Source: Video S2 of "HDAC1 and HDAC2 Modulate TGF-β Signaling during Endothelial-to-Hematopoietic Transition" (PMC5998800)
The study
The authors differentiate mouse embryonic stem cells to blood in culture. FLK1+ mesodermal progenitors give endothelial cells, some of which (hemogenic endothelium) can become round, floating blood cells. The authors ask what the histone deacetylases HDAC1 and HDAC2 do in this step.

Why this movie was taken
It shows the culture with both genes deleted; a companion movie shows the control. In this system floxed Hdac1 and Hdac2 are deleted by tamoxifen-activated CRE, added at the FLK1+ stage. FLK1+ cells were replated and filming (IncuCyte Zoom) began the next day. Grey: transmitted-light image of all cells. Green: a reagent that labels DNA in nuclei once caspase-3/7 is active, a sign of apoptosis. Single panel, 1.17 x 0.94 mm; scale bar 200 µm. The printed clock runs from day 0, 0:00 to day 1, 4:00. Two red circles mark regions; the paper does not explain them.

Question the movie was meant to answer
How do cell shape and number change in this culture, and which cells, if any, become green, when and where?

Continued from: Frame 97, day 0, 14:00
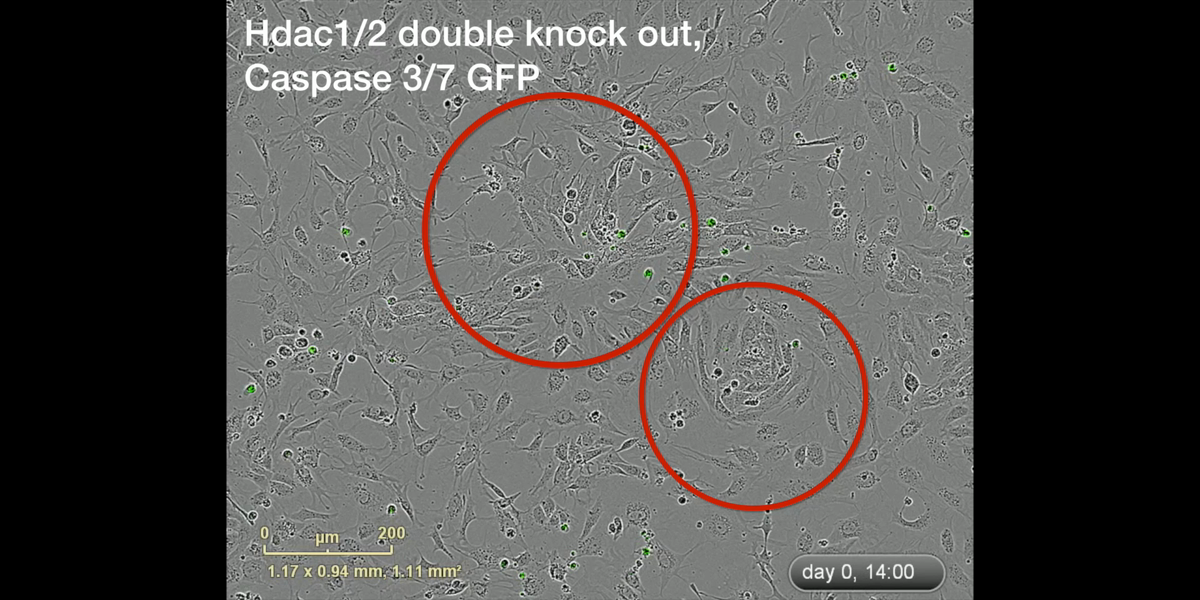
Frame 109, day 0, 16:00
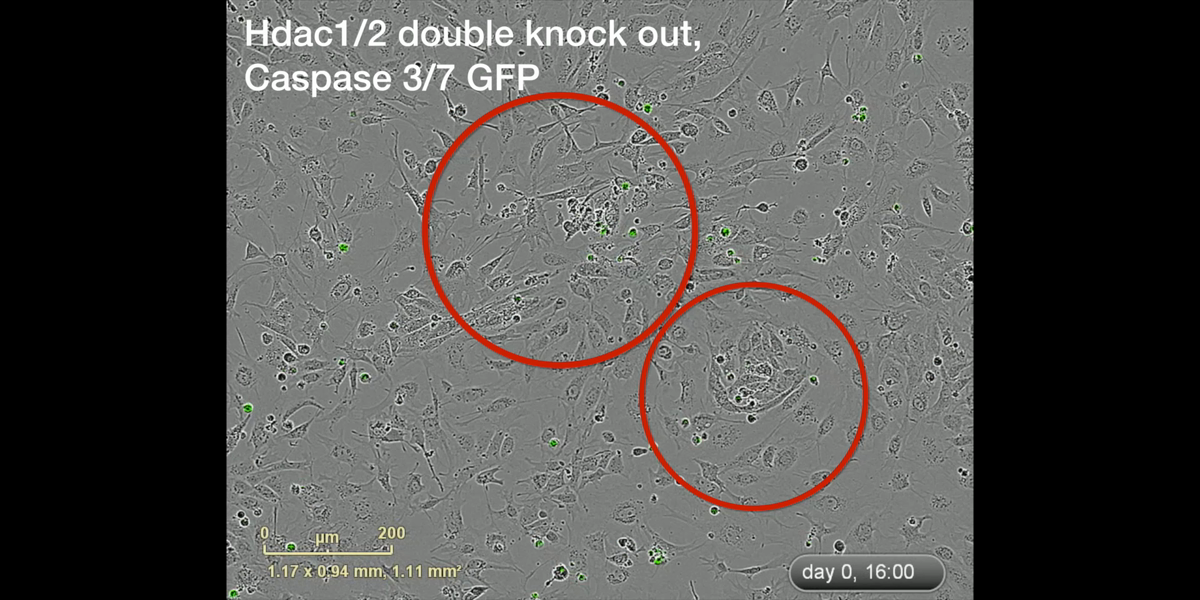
Cells in the upper circle are rounding as a group again, now as a larger, looser cluster of refractile bodies right of its centre. Their uneven sizes suggest a mixture of rounded cells and blebs or fragments. Caspase-3/7 marks only a few bodies at the cluster's edge, so most have not visibly activated the apoptotic programme. Some could be attempting the endothelial-to-hematopoietic transition without HDAC1 and HDAC2, but stress-driven blebbing is at least as likely, and no free-floating blood population is visible.

The lower circle's whorl has tightened into a compact, sharply bordered cluster containing small round cells or debris, probably through continued actomyosin contraction. Labelled bodies sit at its margin, while the core remains largely unlabelled.

The tailed apoptotic body has gone, consistent with detachment or clearance. The large round cell near the upper circle's edge can no longer be identified; a labelled body now lies just outside, so later apoptosis of that cell, judged less likely earlier, remains possible.

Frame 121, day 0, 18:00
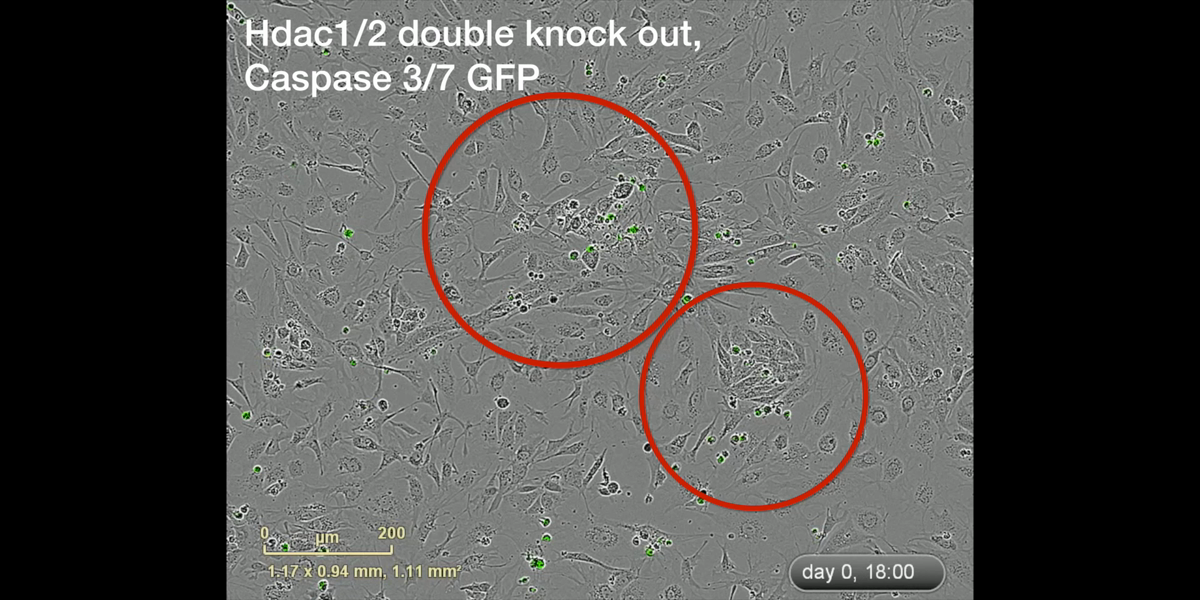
Apoptosis is now more evident among the rounded cells of both circled clusters, while the attached cells beneath them largely survive. In the lower circle, the whorl has lost its curved rim and become a smaller, denser patch of elongated cells, outlined at roughly 12,000 µm² against 16,000 two hours ago, so contraction has probably continued. Few refractile bodies remain in its core; small round bodies now string along and below its lower edge, several with caspase-3/7 signal. The patch has probably shed or pushed out dying cells, although the two-hour step prevents matching individuals. This makes successful blood-cell emergence less likely there.

In the upper circle, rounded, granular cells have spread into a diagonal band with labelled bodies at several points. Many remain unlabelled, including a large vacuole-like cell at its upper end, so stress, engulfment or an attempted endothelial-to-hematopoietic transition remain possible. Similar granular bunches at the far left carry only small labelled spots, and scattered deaths continue outside the circles. No floating blood population has appeared.

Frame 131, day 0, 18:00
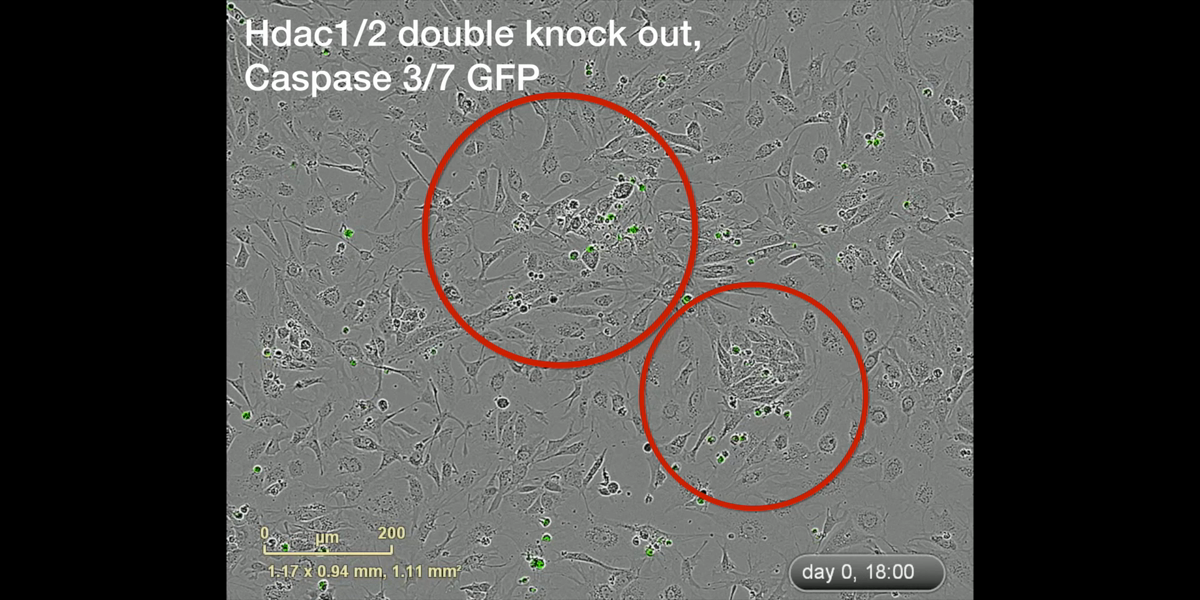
The culture has not advanced: the clock still reads 18:00 and every cell keeps its shape, position and caspase-3/7 signal. The hold therefore says nothing about how long the clusters last or how fast cells are dying.

In the upper circle's band, the large vacuole-like cell is itself unlabelled, with small labelled bodies against its upper and right edges. It is roughly 30 µm long, too large for a typical single emerging blood cell, so a swollen adherent cell, one that has engulfed debris, or several tightly joined cells is more likely. The pointed granular cell below also carries signal only at its tip, again fitting a bound or engulfed apoptotic body. Several small, dark, round bodies lack clear signal and could be early blood-like cells, or dead cells or fragments without labelled DNA. Because one dying cell can yield several labelled fragments, the number of labelled bodies here overestimates deaths if each is counted as a cell.

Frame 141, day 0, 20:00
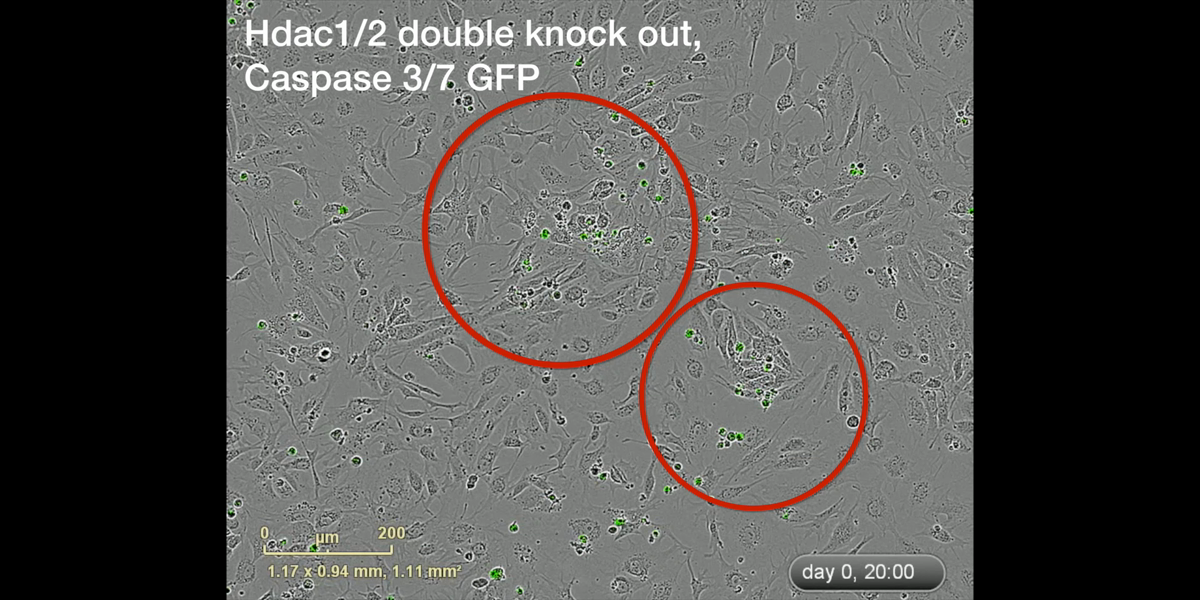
Caspase-3/7-dependent death is now clearer among the rounded and granular cells of both circles, while most spread cells stay attached. In the upper circle, the diagonal band has broken up. Small labelled bodies cluster at its centre beside a broad, finely granular area, probably apoptotic blebs and debris lying on, or being taken up by, adherent cells. Separate round labelled bodies now dot the upper right, so at least some cells there have died rather than emerged as viable blood cells. A large oval, vacuole-like cell remains unlabelled.

In the lower circle, the patch has drawn in further, to roughly 10,000 µm², as a narrow fan of elongated cells with labelled bodies inside and at its lower tip. Its area has fallen at each two-hour step since 14:00, which fits sustained contraction, with loss of cells from the patch as another possible contributor. A separate labelled group persists below.

The far-left granular bunch has largely dispersed, by re-spreading or detachment. Unlabelled round cells remain, but no expanding floating population is visible.

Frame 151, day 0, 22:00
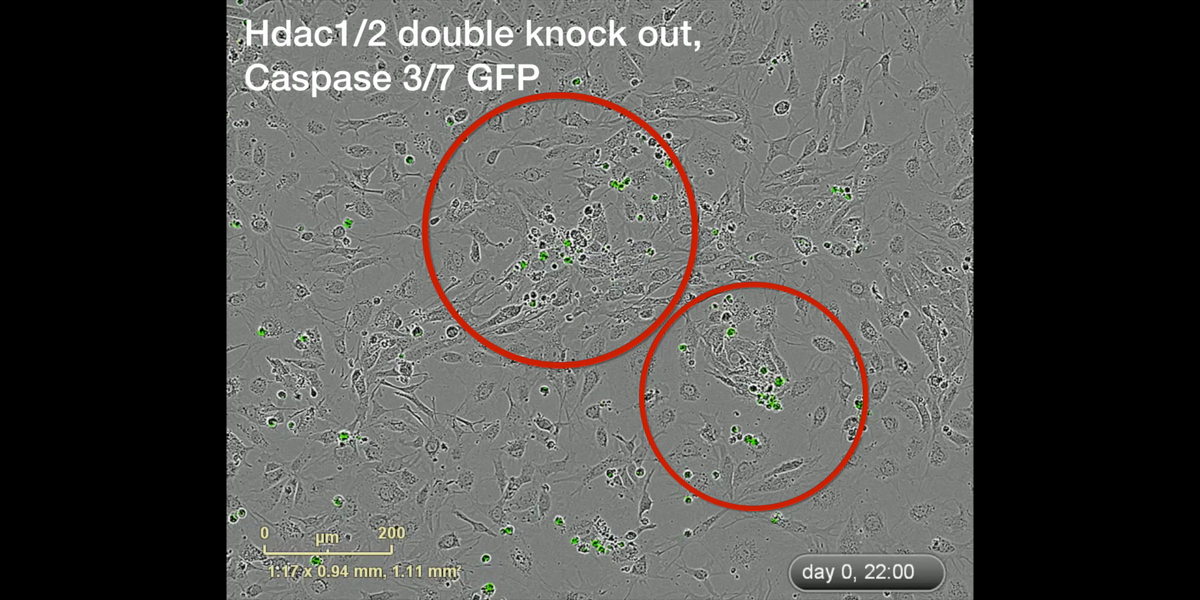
Caspase-driven death is concentrating at the edge of the lower circle's cluster while the attached cells keep remodelling. The fan has drawn in a little further, and flat, unlabelled cells, one with a clear round nucleus, still lie in it. More caspase-3/7-positive bodies pack its lower tip, so dying cells are probably being squeezed out of the cluster or collected there by contraction. The separate labelled group just below is still present, suggesting that clearance there takes more than two hours.

In the upper circle, round, refractile cells have gathered into a central clump. Only a few bodies in and beside it are labelled, so it could hold attempted blood-forming cells or cells not yet positive. A labelled group has also appeared toward the upper right. Below the clump, elongated cells run in parallel, still adherent.

Below the circles, a granular group with labelled fragments has become prominent, and another rounded bunch lies at the left. Rounding and death are therefore culture-wide, and no clear blood-cell release is visible.

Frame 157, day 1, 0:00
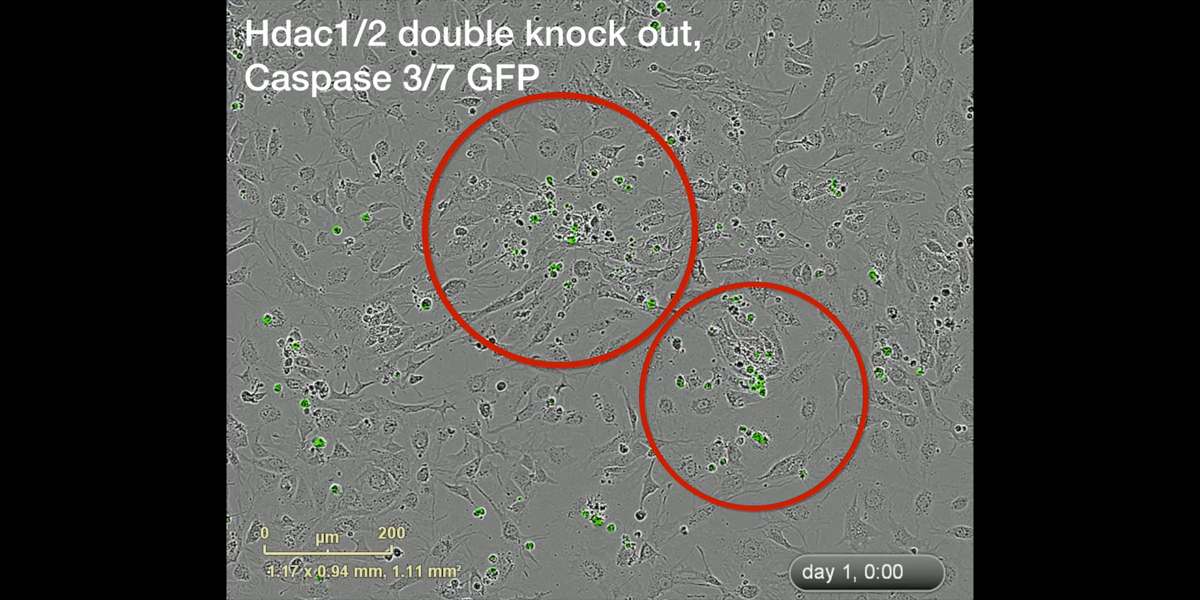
Apoptosis is now accumulating in the rounded cells of both circles, while most spread cells remain attached. In the upper circle, the central clump has become a more granular mass of uneven bodies. Caspase-3/7 signal lies within it and in several bodies around it, including a granular group to its left, so part of the clump is probably fragmenting. Unlabelled round cells remain, and these could still include attempted blood-forming cells.

In the lower circle, the attached cells have drawn into a more compact, curved whorl, so contraction continues despite nearby death. The labelled bodies at its lower tip persist, and more now lie at the circle's upper edge, where mostly unlabelled round bodies sat two hours ago; some of these have probably activated caspase. The separate labelled group below also remains, supporting slow clearance, so the rising signal may combine new deaths with retained bodies.

New labelled bodies right of the circles and a largely unlabelled grape-like bunch to their left show that death and rounding remain culture-wide. No viable floating blood population is evident.

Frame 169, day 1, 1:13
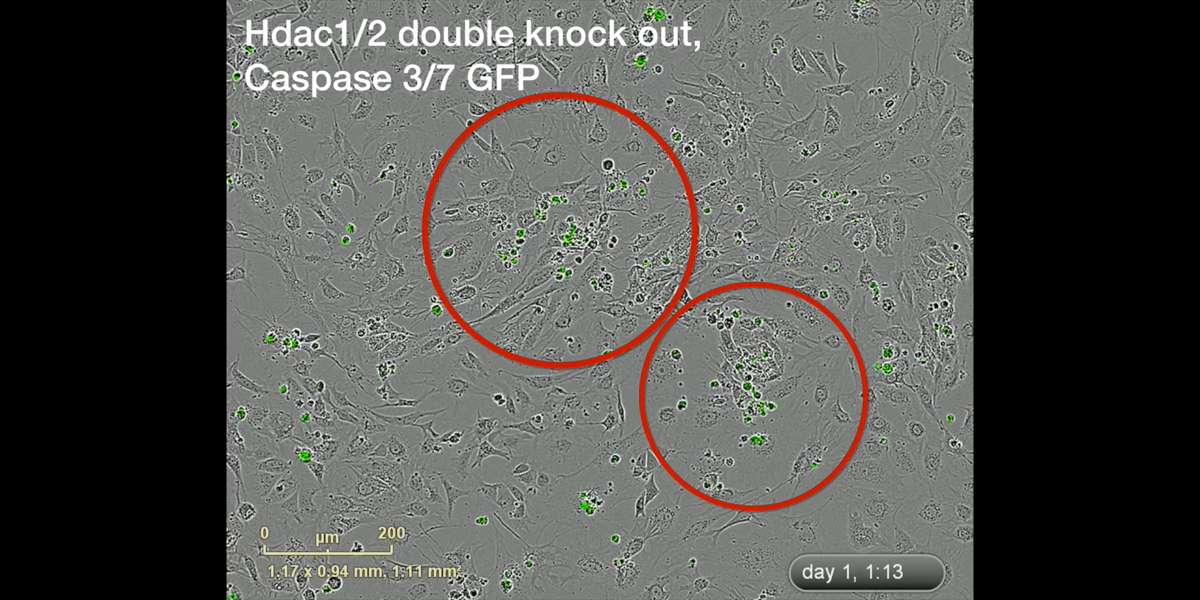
Caspase-3/7-dependent death is progressing in the upper circle, while in the lower one labelled bodies are rearranged around a cluster that stays compact. In the upper circle's central clump, more of the rounded bodies now carry signal, so further cells there have probably activated caspase rather than become viable blood cells. A large, dark, round cell above and to the right is unlabelled; it could be dividing, emerging or swelling before death.

In the lower circle, the curved whorl has become a granular patch of about the same size, and the labelled bodies packed at its tip have spread into a looser chain, perhaps as the cells holding them shifted. The labelled group below is still there with about the same total signal. A labelled group has been seen at this place at every time point since 18:00, which supports slow clearance, although replacement by new bodies cannot be excluded.

Left of the circles, one small grape-like bunch has given way to elongated cells, fitting re-spreading or detachment, while a larger granular bunch closer to the upper circle persists almost unlabelled. Most spread cells remain attached and unlabelled, with no clear floating blood population.

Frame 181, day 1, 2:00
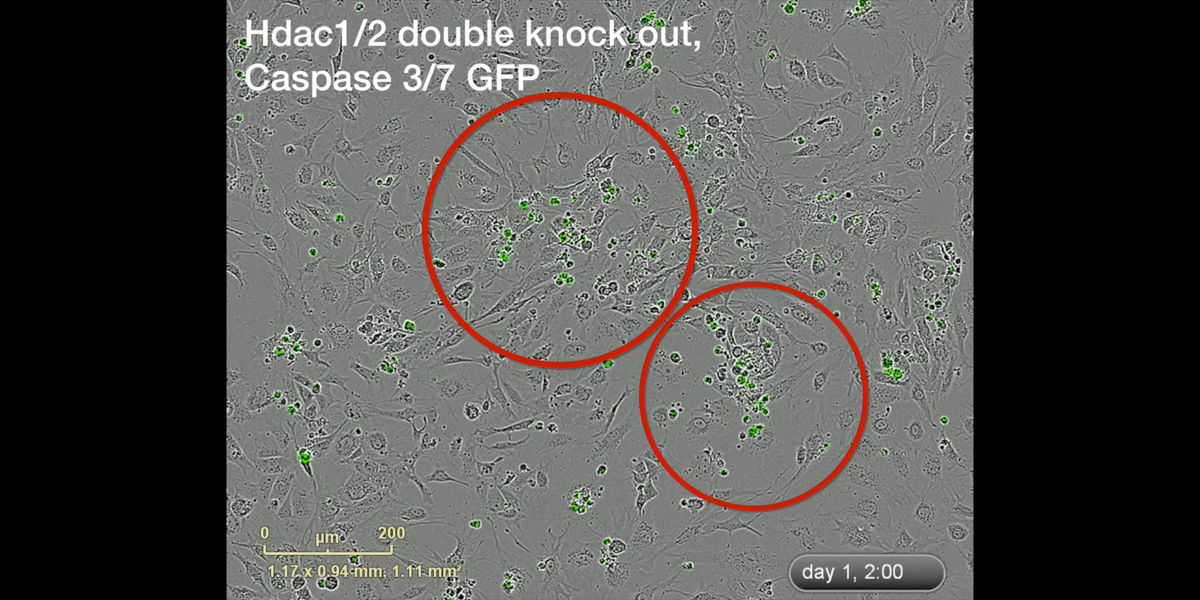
Some cells in the double-knockout culture leave the rounded state quickly while other rounded groups persist, and apoptotic material is still shifting between groups. In the upper circle, the large dark round cell is gone after 47 minutes, and spread, pointed cells lie at its place. It may have divided and re-spread or floated off, so blood-cell release is not shown. The central clump is looser but carries about as much caspase-3/7 signal as before, so its labelled bodies have scattered slightly rather than cleared. Toward this circle's lower right, attached cells now bear more round, mostly unlabelled bodies.

In the lower circle, labelled bodies have packed along the patch's left and lower edges, again fitting extrusion or collection by contracting neighbours.

Left of the circles, the larger rounded bunch has tightened and remains almost unlabelled, as it was at day 1, 0:00 and 1:13, so some cells can stay rounded for at least two hours without visible caspase activation. Where the smaller bunch disappeared, elongated cells remain. No floating blood population is evident.

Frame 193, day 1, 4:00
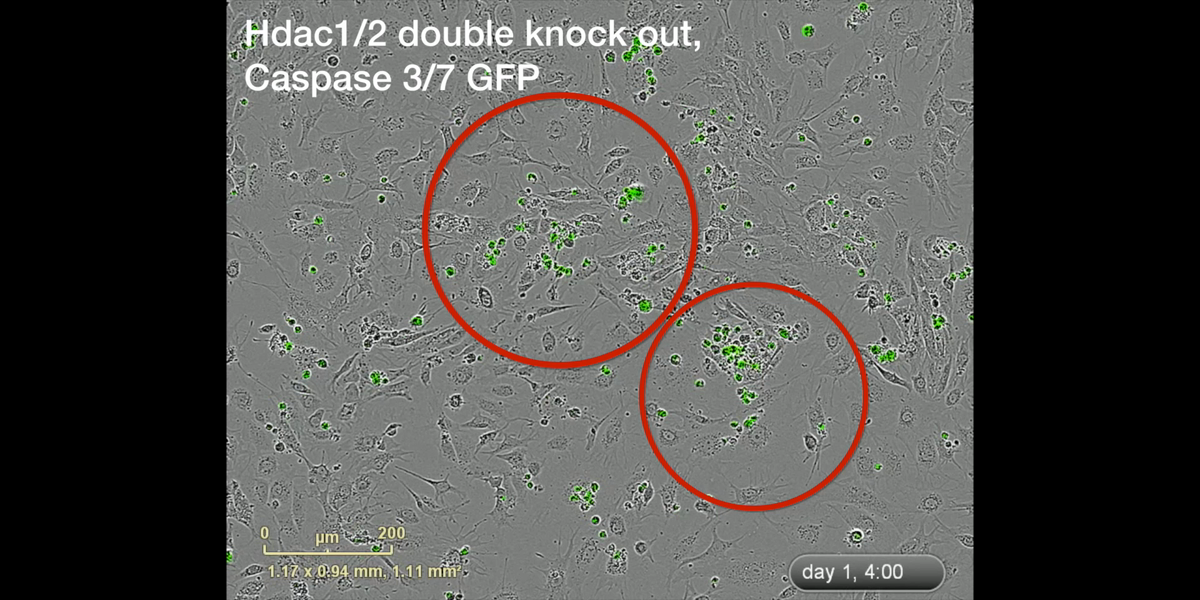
Caspase-3/7-positive bodies keep accumulating where cells are rounded in both circles, and no blood population forms. In the lower circle, the patch is now a compact, roughly triangular cluster, and labelled bodies that lined its left and lower edges now fill its core, with a few left below. Signal in the core has about doubled while signal at the lower tip has fallen, so contraction probably gathers dying cells as readily as it expels them. The two areas together also carry more signal than before, so some core cells are probably newly positive.

In the upper circle, a large, bright, diffuse signal has appeared among the rounded cells at upper right, probably a dying cell or clump, perhaps raised out of focus. The round bodies at lower right have merged into a granular group with few labelled members, so their fate stays open.

The larger bunch left of the circles has shrunk to a few round bodies beside an elongated strand of cells, so some of its cells have probably re-spread or detached. Many spread cells remain attached and unlabelled, so death is selective so far; linking it to HDAC1/2 loss requires the control movie.

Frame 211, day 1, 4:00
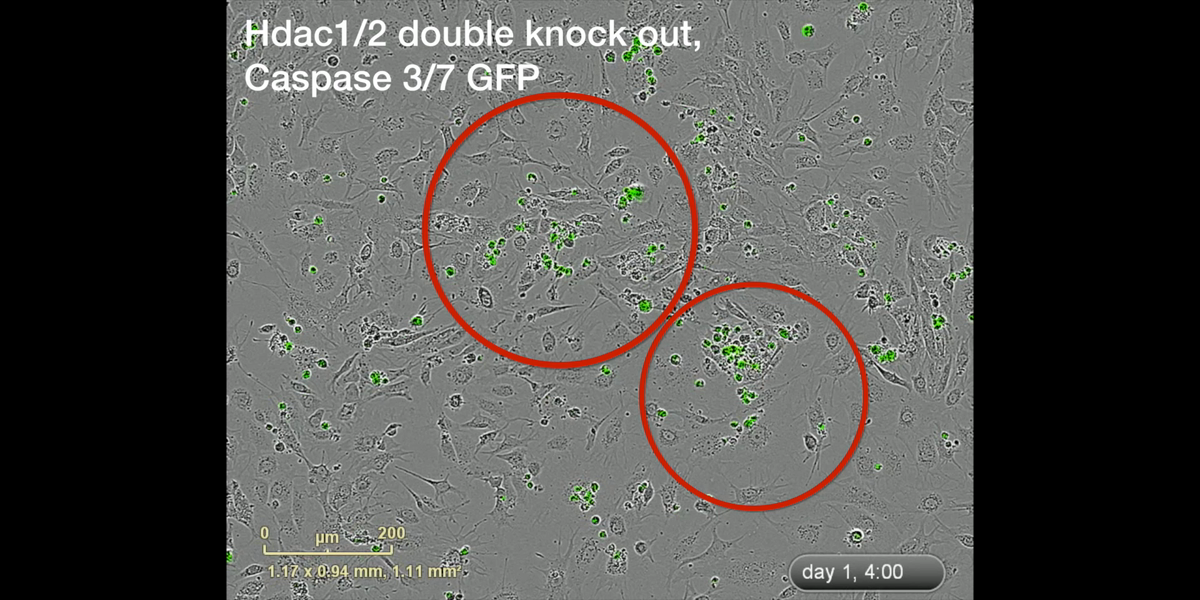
The culture has not advanced: the clock still reads day 1, 4:00 and every cell keeps its shape, position and caspase-3/7 signal. The hold therefore adds nothing about rates of death or clearance.

As an endpoint after 28 hours, apoptosis has gone from a handful of labelled bodies to roughly a hundred across the culture, and they lie about twice as densely in the circled regions as outside, most of all in the lower circle's contracted cluster and the upper circle's centre. Most labelled bodies are small and grouped, fitting fragments, but a round body near the upper circle's lower-right edge is labelled throughout and nearly cell-sized, so it is probably a dying cell not yet fragmented.

Individual cells could not be followed between time points, so the movie shows labelled bodies accumulating where cells round up, not that each rounded cell dies. Spread, unlabelled cells remain common and no floating blood population is evident, but whether HDAC1/2 loss blocks the transition or kills the cells attempting it stays open.

